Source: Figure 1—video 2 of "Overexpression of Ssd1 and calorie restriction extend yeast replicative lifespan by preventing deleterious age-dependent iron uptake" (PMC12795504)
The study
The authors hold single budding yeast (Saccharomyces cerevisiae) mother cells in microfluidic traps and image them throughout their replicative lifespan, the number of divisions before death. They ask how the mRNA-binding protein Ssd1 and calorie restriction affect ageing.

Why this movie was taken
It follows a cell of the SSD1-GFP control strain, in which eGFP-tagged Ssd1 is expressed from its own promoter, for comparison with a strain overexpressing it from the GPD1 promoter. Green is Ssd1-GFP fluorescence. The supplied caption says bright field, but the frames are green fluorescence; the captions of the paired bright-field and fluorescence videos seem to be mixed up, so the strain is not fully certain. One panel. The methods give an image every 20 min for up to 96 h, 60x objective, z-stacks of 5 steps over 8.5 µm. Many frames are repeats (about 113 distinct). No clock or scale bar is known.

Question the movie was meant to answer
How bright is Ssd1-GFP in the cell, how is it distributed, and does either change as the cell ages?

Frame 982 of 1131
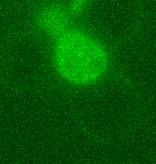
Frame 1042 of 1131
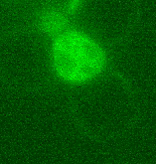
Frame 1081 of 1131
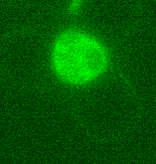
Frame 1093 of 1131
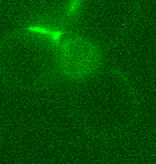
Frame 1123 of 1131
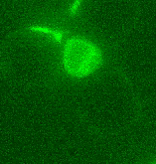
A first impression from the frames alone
The late brightening is not visibly shared with the last bud. The frames show the mother getting brighter over her last cycle while her bud (frames 1026, 1042, 1058) stays clearly dimmer, even when well grown. At frames 610, 802 and 913, buds looked about as bright as she did. Freely diffusing cytoplasmic Ssd1 should enter a growing bud through the open neck. A rise confined to the mother would therefore suggest mother-retained signal: Ssd1 held on a retained structure, or autofluorescence of aged material. This is inference. The last bud also looks blurred, so defocus could explain much of the contrast.

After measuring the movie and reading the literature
Old yeast mother's last bud merely looks dim
In one filmed yeast mother, her last bud (1 of 9 buds measured) looks dimmer than she does as she brightens late in life, but that bud also lies out of focus, so the film does not show that the glow is kept in the mother.

The tests that would settle this could not be run: the movie has one plane per time, no untagged strain and no bleaching across the neck. All claims concern one mother and nine of her buds.

A mother cell and her growing bud share cytoplasm, so a diffusible protein should reach similar concentrations in both. The first reader saw the old mother brighten while her last bud stayed dim, and wondered about signal kept in the mother.

The picture is as described. The mother's core goes from about 102 units to 112, 132 and finally 147 on a flat background. Her last bud has the lowest bud/mother ratio of nine, 0.71; the others average 0.77 to 1.05. The bud is not dimmer than earlier buds in absolute terms (94 against 99, P=0.30); the ratio falls largely because she rises, and she had risen before it appeared.

The inference to retention does not follow. Video 1 is the paired bright field. There the last two of nine buds have bright interiors and dark surrounds, the look of a cell at another height, while the mother keeps hers. The earlier of those two was already at 0.81 when she had risen only about 10%, and a bud at frames 733-751, with a partly similar halo, was at 0.77 with no late rise. The two defocused buds differ from each other only at P about 0.1 on serial images. In the overexpression movie, one late bud was brighter than its mother when sharp, one was dimmer when blurred, and one rose from about 1.0 to 1.38 as it came into focus by eye and grew.

Several measurements go against focus as the whole answer. Blurring earlier buds to a similar edge width gives about 0.9-1.1, not 0.71. The last bud's total light is not above that of earlier large buds. Edge width does not predict ratio; bright-field tone does so only if the last two buds are included; single images contradict it both ways. In video 4 edge width also fails to track ratio in two cases.

I put defocus as the main cause at 0.65. Retention, autofluorescence and pH effects remain untested. The source paper plots whole-cell intensity and, in the figures and passages opened, makes no mother-bud comparison. Its one SSD1-GFP still series shows a last bud that looks as bright as the mother. The rise of Ssd1 in old cells is already published.

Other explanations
1. Ssd1-GFP retained in the mother: 0.13. For: bud core and integrated light do not rise with hers. Against: her signal is diffuse, the paper scores no foci in this strain, the buds are defocused. Untested: FLIP/FRAP.

2. Autofluorescence of the aged mother: 0.08. For: weak endogenous signal. The flow histogram puts ssd1-delete several-fold below SSD1-GFP in culture, but no untagged aged cell is shown. Untested.

3. Optical path, thick mother against small bud: 0.07. Against: buds of similar size at 893-913 read 0.98-1.12.

4. GFP dimmer in a more acid bud (PMC4175738, abstract only): 0.05. Untested.

5. Late synthesis not yet equilibrated, or bud already separated at 1051: 0.02. The rise preceded the bud, which argues against lag.

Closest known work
PMC6097839 (opened at selected passages), the nearest: Ssd1 protein is higher in old yeast by Western blot; same direction as the mother's rise, no bud comparison. What is left as new is only the possible lack of sharing with the bud, which is unproven.
PMC5643315 (opened at selected passages): GFP fusions against early replicative age; no Ssd1, no end of life.
PMC4175738 (abstract only): pH differs between ageing mother and daughter; a possible cause of unequal GFP brightness.
PMC4635334 (abstract only): an aggregate kept by the mother; a focus, not diffuse signal.
Ten searches or fewer; absence from print is not proven.

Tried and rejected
Watershed bud masks included the post edge and halo and gave wrong bud values in several images; hand-placed centres replaced them. The first profile script crashed. Group statistics in a check omitted bud 733-751; its a check values (0.83, 0.68, 0.81) are now reported and weaken any claim that only the last buds are dim. Ratio against edge width: no relation. Ratio against bright-field tone: present only when the last two buds are included. Integrated light per bright-field volume: abandoned because radius depends on focus. Automatic bud picking in video 4 hit mother edges and a focus; replaced by hand centres. Display rescaling: not supported, background flat. Raw saturation: not tested.

